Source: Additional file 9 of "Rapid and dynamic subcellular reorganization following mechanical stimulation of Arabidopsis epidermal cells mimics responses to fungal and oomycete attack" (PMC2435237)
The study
The authors touch the surface of living Arabidopsis thaliana cotyledons with a fine glass or tungsten microneedle, film GFP-tagged actin, microtubules, endoplasmic reticulum (ER) or peroxisomes in the epidermal cells, and ask whether gentle pressure, such as a pathogen might exert, affects the inside of the cell.

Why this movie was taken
It is the ER movie of a touched cell; untouched cotyledons were imaged separately as controls. The plants express GFP-KKXX, a GFP targeted to the ER (green). One confocal view of the cytoplasm under the outer epidermal wall. A tungsten needle (tip 1–2 µm wide) hides what lies behind it, so it can appear as a dark shadow. Each image is a projection of five optical sections. There are 77 images about 35 s apart; the movie starts when the needle touches the cell and is stated to cover the next 52 min. It plays at about 200 times real time, so images repeat over several frames. No clock or scale bar is mentioned.

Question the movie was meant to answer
Does the ER change after the cell is touched and, if so, how, when and where?

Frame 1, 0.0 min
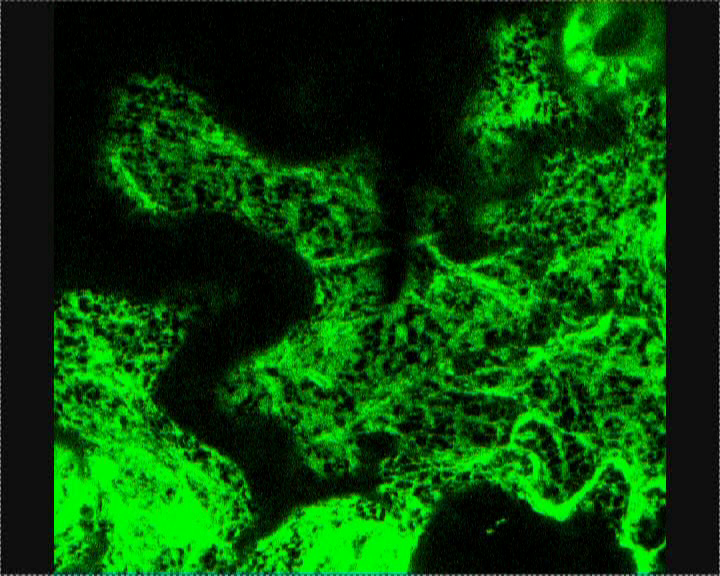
The filmed cell is a lobed pavement cell of the cotyledon epidermis, in which a large central vacuole normally presses the cytoplasm into a thin layer under the outer wall. GFP-KKXX marks the ER in that layer, a continuous membrane system that makes proteins and lipids and stores calcium. In plant cells generally, its tubules and flat cisternae are constantly remodelled, largely by myosin pulling along actin, and thick ER strands tend to follow actin bundles and streaming cytoplasm. The experiment asks whether local pressure, like that of a pathogen trying to enter, reorganises this network.

At first contact the touched cell still has an extended cortical ER: fine meshes fill its lobes, with denser, sheet-like patches and several thick strands between them. The needle's shadow reaches into the cell and ends among this mesh, and no ER patch brighter than the rest marks its tip. Two strands run toward the shadow from either side, but one frame cannot show whether they were already there. The small, bright, curved cell at the upper edge is probably a guard cell. The dark gaps probably reflect cell surfaces outside the five optical sections, so they need not mean that ER is absent there.

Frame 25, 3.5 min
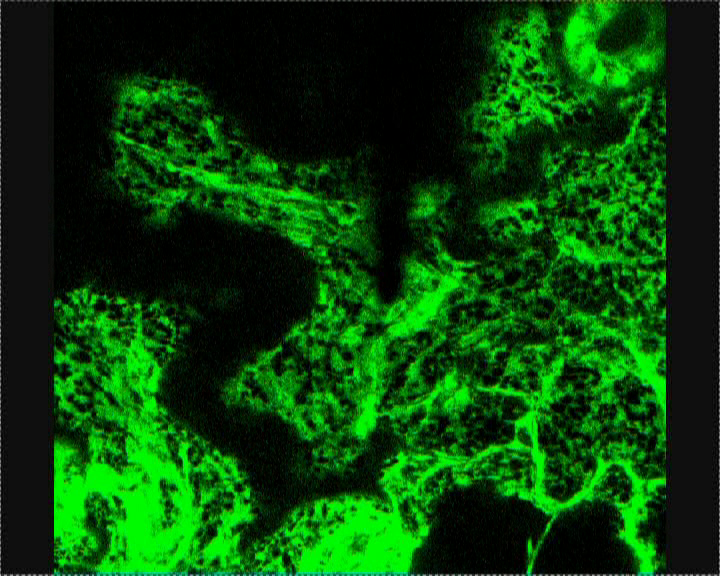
The cell is reworking its ER within minutes of contact, and the membrane beside the needle has become denser. The two strands that first pointed at the needle break up within about two minutes. ER then gathers beside the tip, first as small patches, by 2.9 min as a compact, swirled, sheet-like mass, and now as a thick band passing just beneath the tip. Myosin hauling ER along newly bundled actin, with tubules merging into cisternae, would explain this, but actin is not labelled here. A passing streaming strand, or cortex pushed into the optical sections, could look similar, so persistence at the tip is the test.

Strands also shift far from the needle and in the neighbouring cell at lower left, so much of this is probably ordinary remodelling. In the far lobe, parallel strands now run lengthwise toward the contact region.

One correction: the dark gap at the lower edge is probably vacuole, since a thin ER strand now crosses it.

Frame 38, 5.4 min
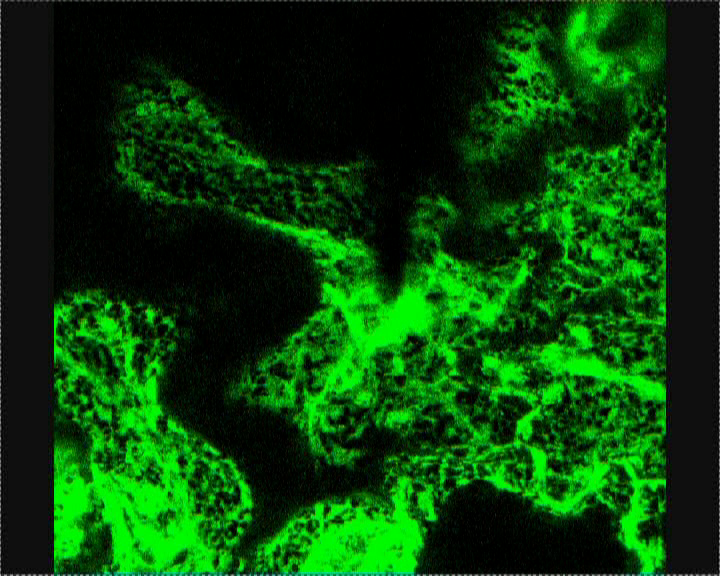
The touched cell keeps ER at the contact site and packs more of it there, so the accumulation passes its first persistence test. The band under the tip shortens by 4.1 min. By 4.8 min it has become a dense patch at the needle's edge, with a second thick strand closing in from the other side, and by 5.4 min the two join in one bright mass directly beneath the tip. A passing streaming strand should have moved on while the rest of the network rearranged, so local capture is now likelier, probably on actin bundles focused at the contact.

ER strands now run into the mass from several sides, including one along the lower margin of the far lobe, whose central strands have dispersed. The lobe's mesh looks fainter, which could mean ER drawn toward the tip, but the guard cell also blurs at 5.4 min, so a small focus shift may contribute. Between 3.5 and 4.8 min, finer, hazier ER also spreads beside the needle, suggesting cisternae or closely packed tubules. The neighbouring cell remodels without any comparable focus.

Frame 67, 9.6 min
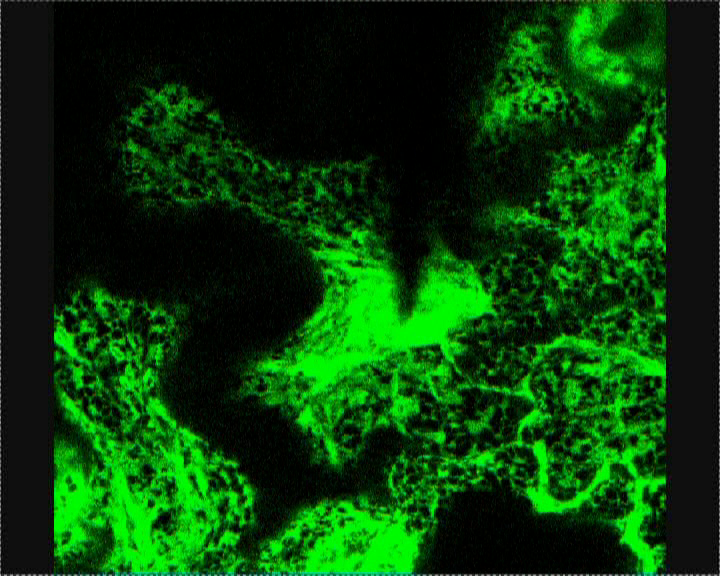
The touched cell is now building a stable ER accumulation that wraps the contact site. By 6.1 min dense ER flanks both sides of the tip, still fed by the strand along the far lobe's margin. That strand has gone by 6.8 min, yet the mass keeps growing. It widens on both sides, looks looser at 8.1 min, then compacts again. By 9.6 min it has a sharp inner edge and a thick extension into the adjacent small lobe. Growth while individual strands come and go argues for retention at the contact, not a single passing stream.

The signal is too dense to resolve tubules, so this is probably stacked or merged cisternae, perhaps within a locally thickened pool of cytoplasm; an ER marker alone cannot separate these. Beyond the mass, patches and broad strands give way to open mesh and thin strands, as if membrane were drawn inward. However, the neighbouring cell's mesh also opens somewhat, without any comparable focus, so depletion remains unproven.

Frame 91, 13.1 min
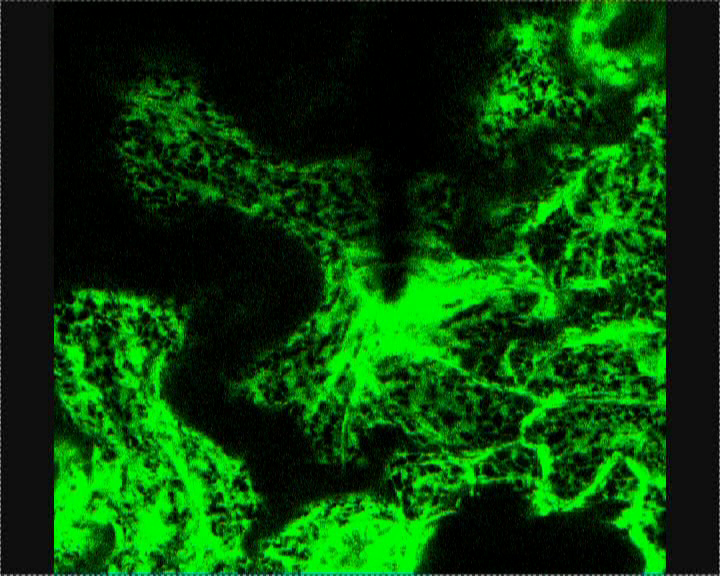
The touched cell keeps its ER focused at the contact, but rebuilds the accumulation from a wrapping mass into a radial one. The mass loosens at 10.7 min and sends strands into the lower lobe by 11.3 min. By 12.5 min it is compact again, and by 13.1 min strands fan out from the tip toward several margins, the thickest away from the far lobe. Meanwhile the far-lobe flank and the small-lobe extension thin back to mesh. So the location is stable while the shape is not, and "stable accumulation" was too strong.

This geometry suggests ER held on actin bundles converging on the tip, with myosin moving membrane along them; the direction of transport cannot be read. The needle's shadow also shifts slightly, and the dense ER still abuts it, which may mean that the cell tracks the contact.

Farther off, another radiating ER pattern and thicker strands appear without a needle, and sheet-like patches return in the neighbouring cell, so radial form alone is not touch-specific. The persistent density at the tip remains the stronger evidence.

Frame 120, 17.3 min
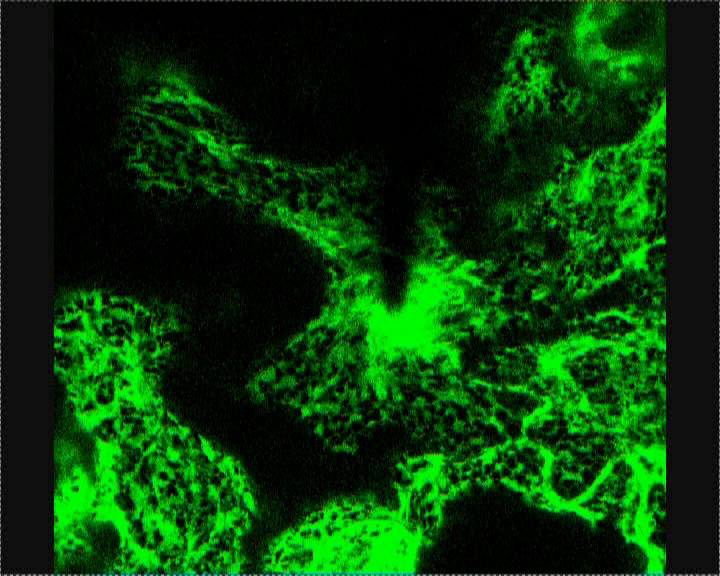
The touched cell holds its ER focus at the contact but draws it into a smaller, more central patch. The long strands that fanned out at 13.1 min shorten, and ER first broadens beside the tip and into the lower lobe. The mass then contracts in steps, loosening at 15.8 min before tightening, until by 17.3 min a dense core sits directly beneath the tip with a short, frayed fringe. Open mesh replaces the outer strands. Probably actin converging on the tip retains a core while peripheral membrane keeps exchanging with the network. The core is saturated, so a smaller area need not mean less ER.

The radiating pattern away from the needle disperses within about two minutes, while the focus at the tip survives. That strengthens the case for touch-linked retention. A new dense node farther off is too recent to judge. In the far lobe, lengthwise strands again run toward the contact. Another thin strand briefly crosses the dark lower gap, supporting its reading as vacuole.

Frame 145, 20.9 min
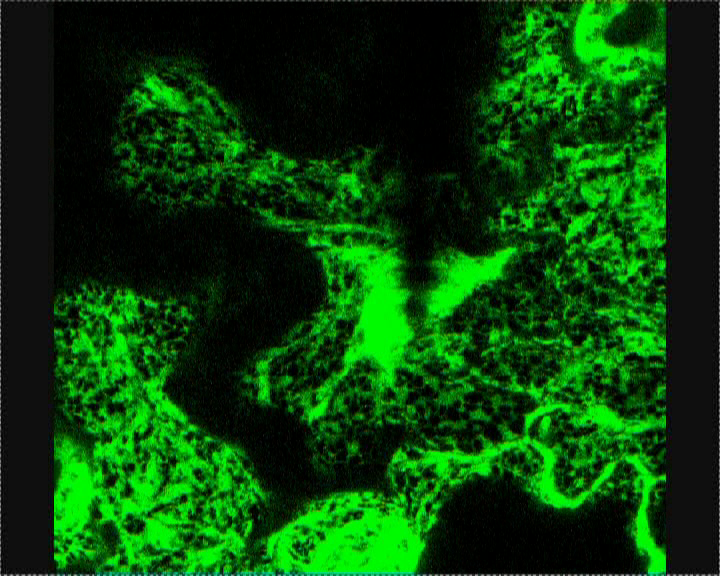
The touched cell keeps its ER concentrated at the contact but moves it from a core beneath the tip to the tip's flanks. The core is still compact at 18.4 min. By 19.2 min dense ER is spreading up both sides, and by 20.3 min it forms a thick U around the tip. By 20.9 min two separate masses remain, with ordinary mesh just below the tip between them. Strands have linked the mass to the lower lobe's margin since 18.4 min, so actin anchored there probably helps hold or reposition ER.

The final split needs caution: ER appears abruptly across the upper tissue, the guard cell sharpens and the needle's shadow shifts, so the focus or contact changed. The wrapping began before that and is more secure.

Farther off, the dense node from 17.3 min disperses within about two minutes. By contrast, a thick, winding strand persists without a needle, probably ER along a wavy side wall, so persistence alone does not identify a touch response.

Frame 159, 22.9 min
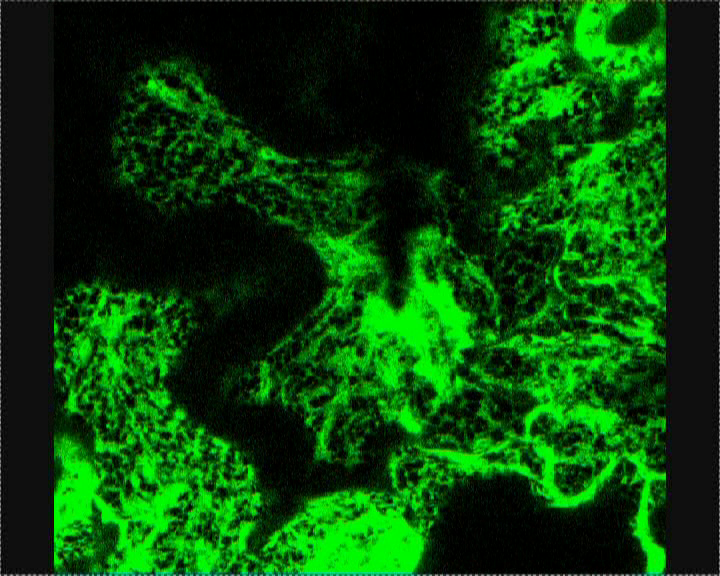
The touched cell rejoins its split ER into a single focus beneath the needle tip, so the flank arrangement was temporary. The two masses are still apart at 21.6 min. By 22.2 min they have fused under the tip and send strands into the lower lobe and out to the side, including a long, thin one reaching the winding strand. By 22.9 min that thin strand is no longer distinct, and a dense, ragged core extends toward the lower lobe. Probably ER stays captured near the contact while the actin tracks linking it to the cell margins are repeatedly rebuilt.

The guard cell and upper tissue stay in view throughout, so a focus change is unlikely to explain the rejoining. The needle's shadow does shift slightly, so a small contact change could have prompted it.

Strands and patches also rearrange away from the tip and in the neighbouring cell, again without a comparable focus. The winding strand keeps its course, which supports the side-wall reading.

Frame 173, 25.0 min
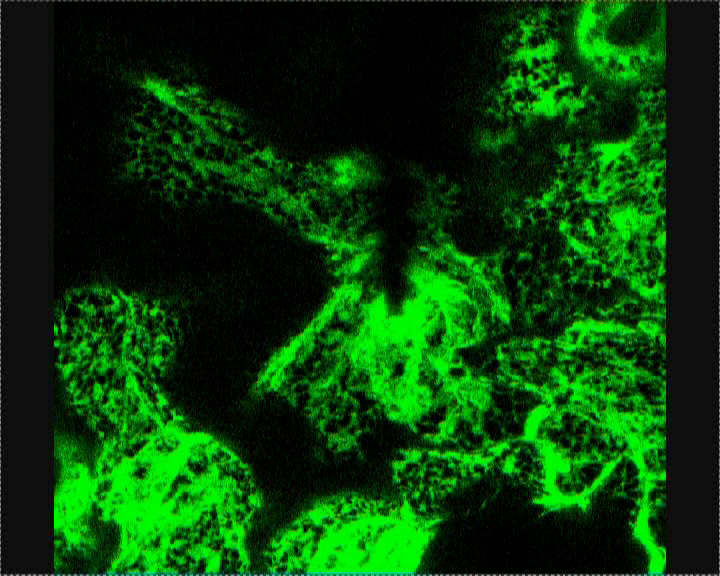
The touched cell keeps ER at the contact while loosening its dense core into a broader, swirled mass. By 23.7 min only a small core remains saturated beneath the tip, with a strand reaching the lower lobe's margin. By 24.3 min strands radiate from it, some curving around dark, ER-poor gaps that may be vacuole or organelles. By 25.0 min these gaps have largely filled, and curved, layered ER spreads beside and below the tip. Probably the membrane is being reshaped between bundled strands and cisternae while remaining captured, as in the earlier loosening and tightening.

A thick strand now runs along the lower lobe's margin toward the contact, and a patch has formed beside the needle shaft since 24.3 min, so ER collects near the needle as well as under its tip.

The lower-left neighbour also builds broad, dense ER, without a needle-centred focus. Upper tissue fades at 25.0 min, so a focus shift may exaggerate these differences, but sheet-like density alone is not touch-specific.

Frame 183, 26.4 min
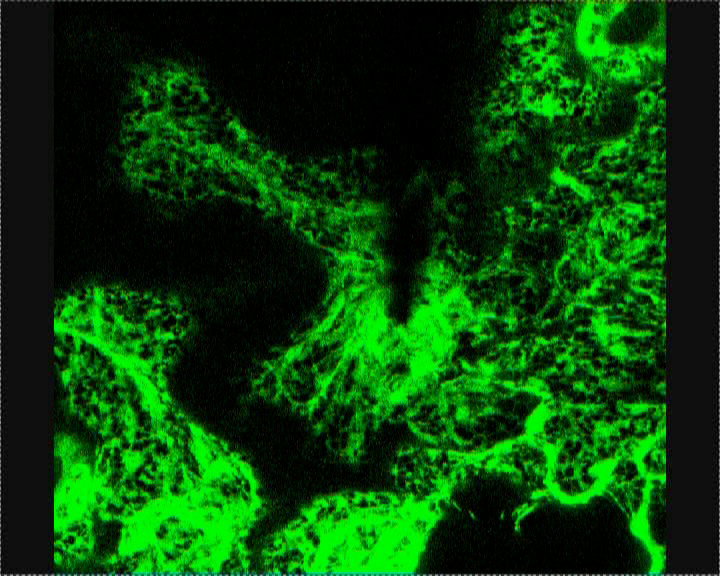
The touched cell tightens its ER focus again, then opens it into a fan of strands converging on the needle tip. By 25.7 min the swirled membrane has condensed into a nearly solid mass beneath and beside the tip, and the thick strand along the lower lobe's margin has thinned. By 26.4 min many roughly parallel strands run through that lobe toward the contact, and the remaining dense ER flanks the tip. Probably actin bundles spread from the contact into the lobe and ER aligns along them. Far-lobe strands also run toward the tip.

The patch beside the needle shaft is gone by 25.7 min, so it was not lasting capture. Focus and needle shadow shift slightly at 26.4 min, which may sharpen the fan.

The lower-left neighbour forms a long, thick strand at the same time, so bundling is not touch-specific. A radiating pattern has also appeared without a needle, so what marks the contact is that dense ER has stayed at or beside the tip since about 5 min, whatever its shape. Short strands in the dark lower gap again fit a vacuole crossed by cytoplasm.

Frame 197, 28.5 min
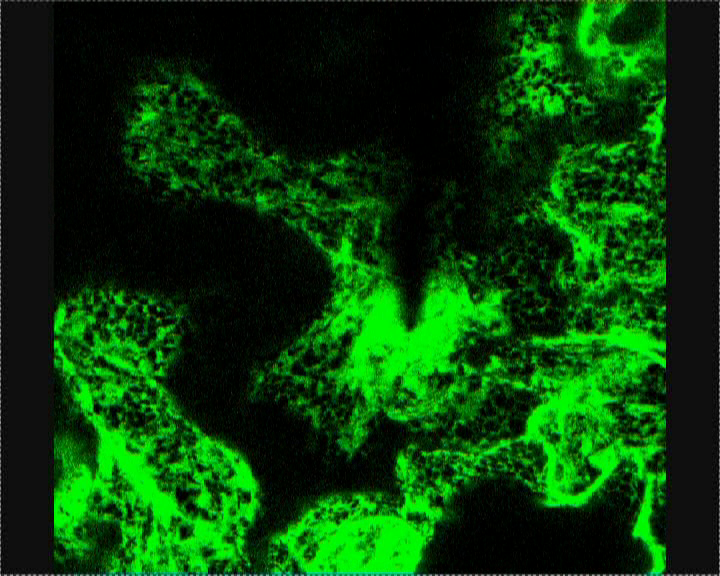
The touched cell gathers its ER back into a compact focus at the contact, so the fan was another short-lived arrangement. By 27.2 min the lower lobe's parallel strands have shortened and broken up into mesh. By 27.7 min dense ER fills the area beneath the tip, and by 28.5 min it forms a nearly solid V cupping the tip. Far-lobe strands also give way to mesh. Probably the actin tracks into the lobes dissolve while a core of ER stays captured, but loss of strands alone cannot show that their membrane moved into the core.

Away from the needle, a long, straight strand appears by 27.7 min and thickens. It points toward the contact but stops short, so it may be a streaming strand rather than a supply route. Dense, swirled ER also builds beside the winding strand by 28.5 min, again showing that density alone is not touch-specific. The guard cell dims slightly then, so a small focus shift may contribute.

Strands in the dark lower gap change position and vanish, as transvacuolar cytoplasm would.

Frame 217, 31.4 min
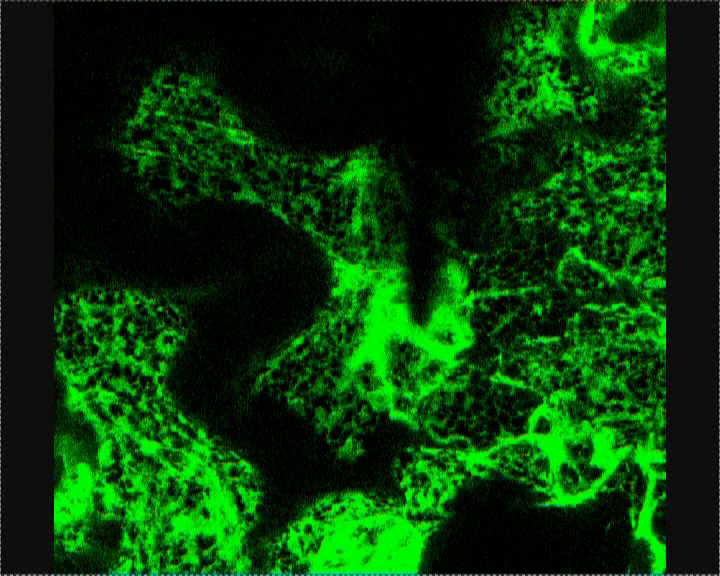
The touched cell keeps ER at the contact but opens its solid V into a coarse framework of thick strands. By 29.5 min the flank away from the far lobe has thinned, and by 29.9 min the densest ER lies beneath the tip and on the far-lobe side. Short strands bristle from this core by 30.9 min. By 31.4 min it has split into thick, curved strands around ER-poor gaps, including a loop beside the tip, where a thin, straight strand ends. Probably ER bundles along actin converging on the contact, leaving gaps of vacuole or organelle-rich cytoplasm. The needle's shadow shifts slightly at 31.4 min, so a small contact change may contribute.

ER also builds along the shaft from 29.9 min, but an earlier patch there was transient.

Elsewhere, the long, straight strand breaks up by 29.9 min, as a streaming strand would, and the dense swirl beside the winding strand opens into loops and mesh. The neighbour's thick strand also disperses by 31.4 min. These shorter-lived structures strengthen the case for touch-linked retention.

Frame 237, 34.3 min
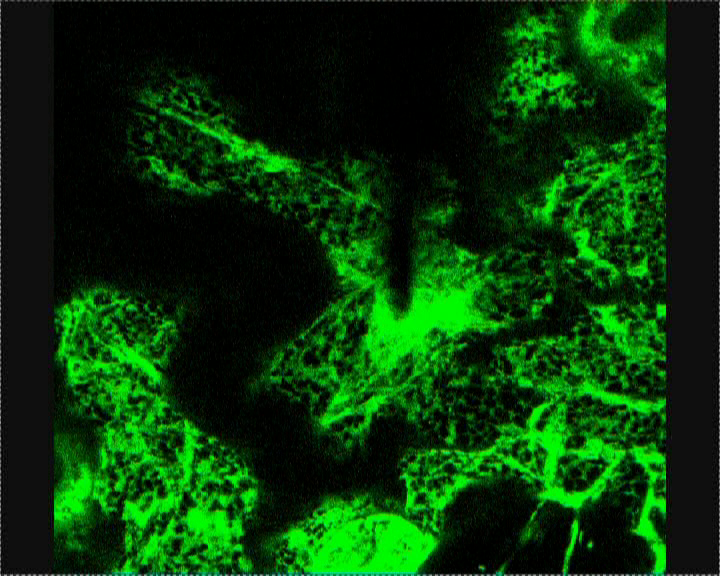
The touched cell closes its coarse ER framework into a dense sheet, then tightens it into a compact focus at the contact. Gaps still separate the thick strands at 32.4 min. By 32.8 min finely streaked ER fills much of the lower lobe, and thin strands radiate from the tip. By 33.8 min the mass has narrowed to a thick band under the tip, and by 34.3 min its core lies beneath the tip and on the flank away from the far lobe. Thin strands fan into the lower lobe, probably along actin anchored at the contact. The needle's shadow shifts toward the far lobe, which may account for some of this change of side.

In the far lobe, a thick lengthwise strand forms by 32.8 min, straightens, then thins. It runs toward the needle shaft but does not visibly join the core, so supply is unproven.

The guard cell blurs and gaps widen in nearby tissue, so a focus shift contributes by 34.3 min. A thick strand crosses the dark lower gap, then gives way to thinner ones, strongly supporting its reading as vacuole.

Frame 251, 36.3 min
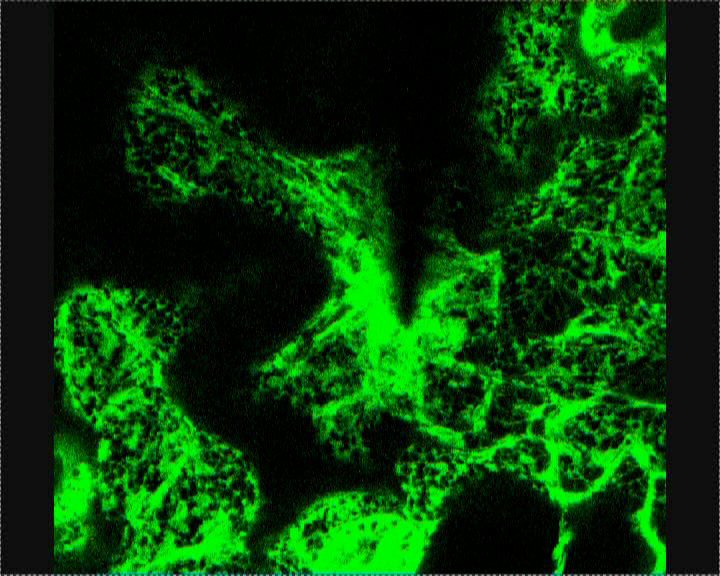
The touched cell holds ER at the contact but shifts its bulk from the flank away from the far lobe to the far-lobe side. By 35.0 min the core has shrunk to a cup beneath the tip, with a separate dense patch in the neck of the far lobe. By 35.6 min dense ER bridges them and strands reach into the lower lobe. By 36.3 min one thick band runs from the neck along the shaft, past the tip and into the lower lobe, while the opposite flank opens into strands framing ER-poor gaps. Probably actin bundles in the neck now connect with those at the contact and ER spreads along them. This is the far-lobe link missing at 34.3 min, though whether ER moves toward or away from the tip remains unknown.

The guard cell and upper tissue sharpen at 35.0 min and the needle's shadow widens, so focus or contact changed; the joining continues afterward and is more secure.

Strands across the dark lower gap vanish by 35.0 min and a thick one returns by 36.3 min, as expected of transvacuolar cytoplasm.

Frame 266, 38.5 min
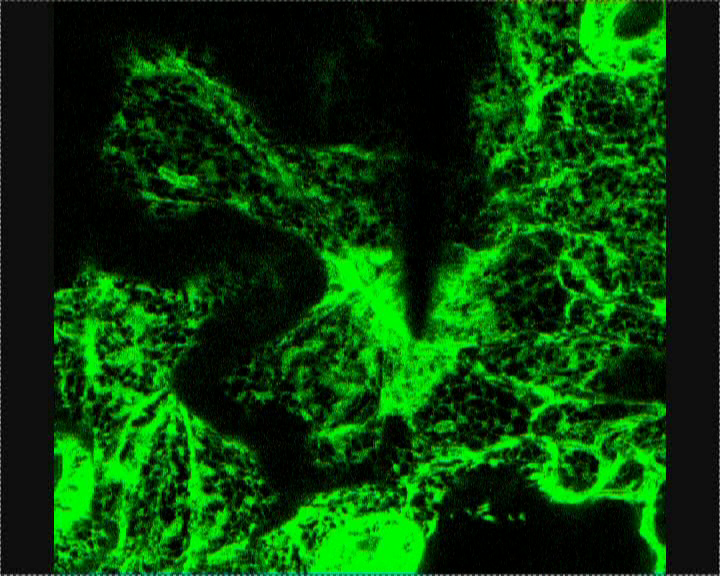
The touched cell spreads its ER from the one-sided band into a V around the contact, then draws part of it into a patch below the tip. By 37.0 min finely textured, sheet-like ER fills the gaps on the flank away from the far lobe. By 37.8 min both flanks are dense and the ER beneath the tip has opened around small gaps, while a long strand through the far lobe joins the nearer flank. Probably cisternae spread between actin bundles anchored at the contact.

By 38.5 min the neck has thinned to mesh, but dense ER remains at the tip and reaches toward the lower lobe. The guard cell, upper tissue and needle shadow all change then, so refocusing or altered contact may explain part of this last step.

At 38.5 min the untouched lower-left neighbour also shows strands converging on an indentation of its margin. Strand convergence alone is therefore not touch-specific, and the repeated return of dense ER to the tip is the stronger evidence.

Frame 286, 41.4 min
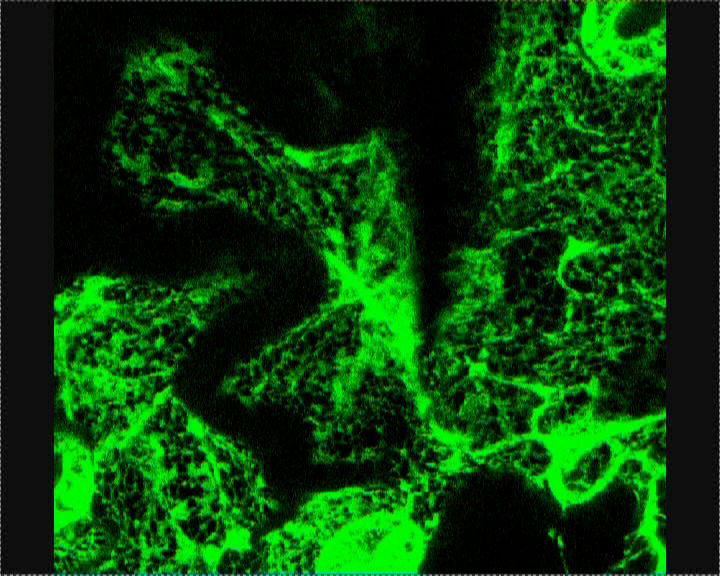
The touched cell leaves its ER focus behind as the needle slides away from it, so the contact loses much of its dense ER. The end of the needle's shadow has moved toward the lower lobe's margin since 34.3 min, by roughly two widths of the shadow near the tip, while the cell outlines stay put. At 39.2 min dense ER still fills about two thirds of the area around the tip; by 41.4 min it fills about a third, and the densest membrane lies up the shaft toward the far lobe. The guard cell stays sharp, so a focus change is an unlikely cause. ER captured at the earlier contact may take minutes to follow a new one, or capture may be weakening; the two cannot be separated here.

Meanwhile the patch below the tip loosens, short strands bristle from the core by 39.9 min, and a narrowing cable runs from the tip to the thick ER leading to the winding strand. The opposite flank fades to mesh. Probably ER collapses onto an actin bundle linking the contact to the margin; direction of transport remains unknown. By 41.4 min the core opens into thick crossing strands, and ER appears along the shaft and upper cell edge, partly perhaps by unmasking.

The winding strand also thickens strongly, so it probably carries mobile cytoplasm and is not just a wall outline. The neighbour's convergence weakens only gradually, over about three minutes.

